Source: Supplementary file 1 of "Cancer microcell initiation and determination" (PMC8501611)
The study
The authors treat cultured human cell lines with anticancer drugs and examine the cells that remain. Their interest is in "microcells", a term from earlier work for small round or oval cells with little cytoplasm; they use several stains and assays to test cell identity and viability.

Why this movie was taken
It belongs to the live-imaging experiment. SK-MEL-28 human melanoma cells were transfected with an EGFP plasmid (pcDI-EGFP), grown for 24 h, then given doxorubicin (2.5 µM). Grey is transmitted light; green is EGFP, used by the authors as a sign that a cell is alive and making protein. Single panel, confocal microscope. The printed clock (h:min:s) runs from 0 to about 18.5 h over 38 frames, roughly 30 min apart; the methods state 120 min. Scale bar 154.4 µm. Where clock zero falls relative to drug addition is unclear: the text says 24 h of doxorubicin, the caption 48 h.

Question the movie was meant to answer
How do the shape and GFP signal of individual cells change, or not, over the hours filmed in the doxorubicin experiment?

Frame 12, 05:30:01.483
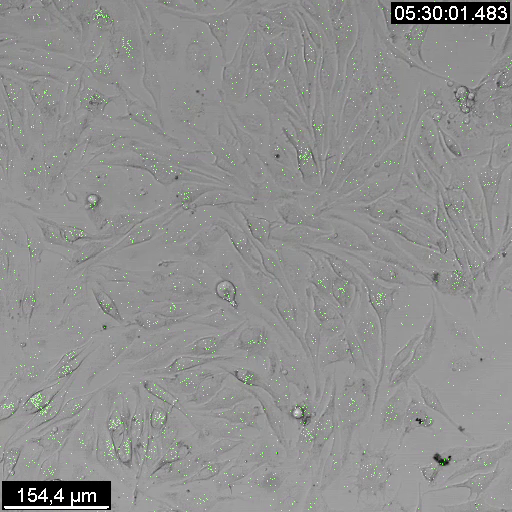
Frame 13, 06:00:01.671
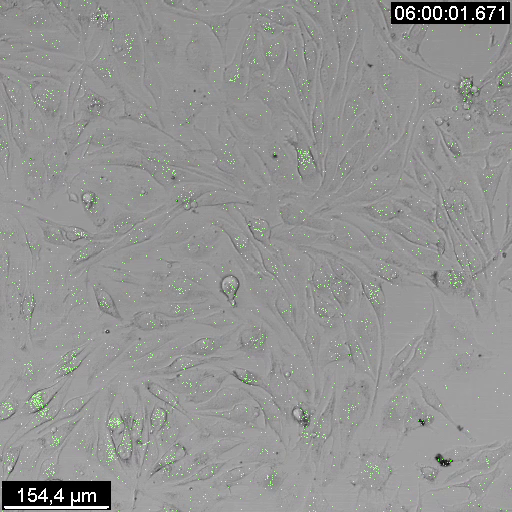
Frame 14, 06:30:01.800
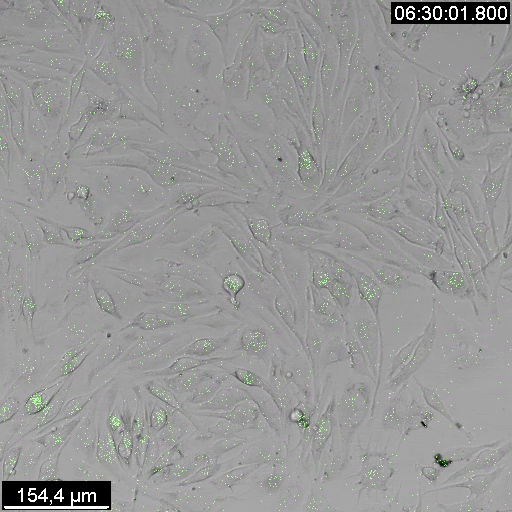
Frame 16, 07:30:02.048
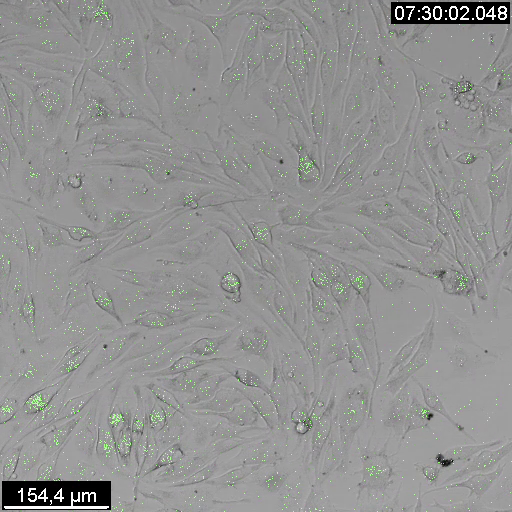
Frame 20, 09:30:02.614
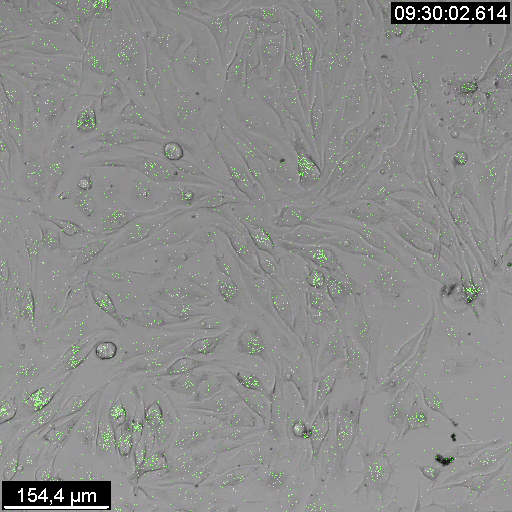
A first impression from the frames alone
Marker signal persists or increases over cells that have come apart. Seen: the upper-margin cell blebs into vesicles by frame 12, yet its remnant carries dense signal to the last frame. The right-margin cell balloons and leaves dark clumps that also keep dense signal. Known: a cell that loses its membrane barrier should lose soluble EGFP, while doxorubicin and dying material can fluoresce. Inference: the study's use of this signal as a sign of a living, protein-making cell may fail here. Sealed apoptotic fragments that keep EGFP are an alternative.

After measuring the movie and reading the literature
Broken cell's green glow is not life proof
One melanoma cell that breaks apart during doxorubicin treatment keeps glowing green, but its glow rises no faster than that of 39 tracked spots elsewhere in the field, so the rise does not show that the remnant is alive and making protein; what produces the glow was not tested.

One cell near the upper margin rounds up and, about five hours into the movie, breaks into a dark core and vesicles. The core keeps glowing green and its event density rises about fivefold. The second cell named, at the right margin, is weaker evidence: it glowed before ballooning, one of its two clumps glows clearly, the signal is unsteady and living cells cross it. So one of the two cases is clean.

The decisive experiments cannot be run on this file. There is no spectrum, no untransfected well, no permeability dye and no second movie. Neither the source of the glow nor the death of the remnant is tested.

The movie does allow a comparison. Thirty-nine other green spots, chosen at mid-movie and tracked in both directions, all brighten; their median rise is 5.0-fold against 4.9-fold for the remnant, and 20 of 39 rise more. Empty background stays flat. A cruder untracked measure did show the remnant gaining on its field, from 1.65 to 2.32 times. On the tracked comparison, the rise is not special to the remnant, so it does not point to regeneration.

What the signal is remains open. In six cells chosen because their nucleus was resolved, green sits in a patch beside a nearly dark nucleus; in one, this holds over ten frames. Free EGFP would normally enter the nucleus, so this favours doxorubicin in perinuclear compartments (known in resistant cells) or stress autofluorescence. But the same test on all 41 picked positions did not show exclusion: centre lower in 22, higher in 19, and lower in only 8 of the 19 with clear signal. The picks may miss true nuclei, but the general claim is not supported. Signal above background is found at 34 of 41 picks against 45% of random positions, which suggests broad labelling without proving a non-EGFP source.

The source paper builds Fig. 4 on what appears to be this very cell and reads it as an apoptotic cell that regenerates into a living, GFP-making microcell. The Methods describe no drug-only imaging control or death dye for this experiment. The glow is therefore in the paper; the doubt is not.

The nearest published result is that GFP hardly separates live from apoptotic cells (PMC6100089). Retained EGFP in a sealed apoptotic body is a strong rival, and it too would make the glow a poor sign of life. The first reader's caution is fair, but its reasoning from membrane loss is untested. What is new is modest: a tracked comparison showing that this paper's showcased remnant brightens like the rest of the field.

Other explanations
1. Real EGFP, accumulating in the field and retained in a sealed apoptotic body (about 35%). For: apoptotic cells hold GFP close to live levels (PMC6100089); the 41-pick test does not show nuclear exclusion. Against: 6 selected cells with a patch beside a dark nucleus; the signal keeps rising after breakup. The glow would still not prove life.
2. Living, regenerating microcell newly making EGFP, the authors' reading (about 8%). For: the core rounds up and its signal rises; the cruder ratio rises 1.65 to 2.32. Against: late/early fold is at the middle of 39 tracked spots, and signal predates breakup. Viability itself is untested. Caution: another cell (frames 26-30) broke into blobs at frame 28, then a single round body was seen in frames 29-30; one view, not followed, so blebbing alone need not mean death.
3. Overlap with, or uptake by, a neighbour (about 8%; higher for the right clump). For the upper core a neighbour's patch is separate in frame 34.
4. Scatter or detector artefact (about 4%). For: black debris carries events from frame 1. Against: transparent cells glow and cell-free background stays flat.

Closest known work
Nearest: PMC6100089 (opened): GFP intensity differs little between live and apoptotic A549 cells, so apoptotic cells can be counted as viable. Same warning; differs in stable GFP, flow cytometry, other toxins. What is left as new: applying it to this paper's one showcased remnant, with 39 tracked comparison spots.
PMC8501611 (opened): source; same cell, opposite reading.
PMC5043608 (opened): doxorubicin, 488 nm excitation, perinuclear lysosomes in resistant MCF-7 but nuclear in sensitive cells; different cells and a 560 nm long-pass.
PMC6092379 (opened): green autofluorescence rises in stressed cells, including HeLa with hypochlorite; different agent, no remnants.
PMC11274385 (opened, keyword passages only): paclitaxel microcells, same line; no GFP passage returned.
PMC7882688 and PMC12401683 (abstracts only): lysosomal doxorubicin; content release from apoptotic bodies.

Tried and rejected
Global gain drift: rejected, cell-free background flat; a first background box contained cells and rose misleadingly. White overlay pixels as unrelated noise: correlation with green density 0.24 at frame 1, 0.62-0.71 later, so counted, but early frames are less certain. General nucleus exclusion: tested on all 41 picks and not supported; kept only for 6 selected cells. Nuclear doxorubicin as the whole source: argued against by those 6 cells but not excluded for the rest. Remnant brighter than its field: only by the untracked ratio, not by the tracked comparison. 'Most cells labelled': narrowed to 34 of 41 picks, with 45% at random positions. Right clump: set aside because of overlap and unsteady signal. Darkness in despeckled images was not used, being contaminated by the overlay.

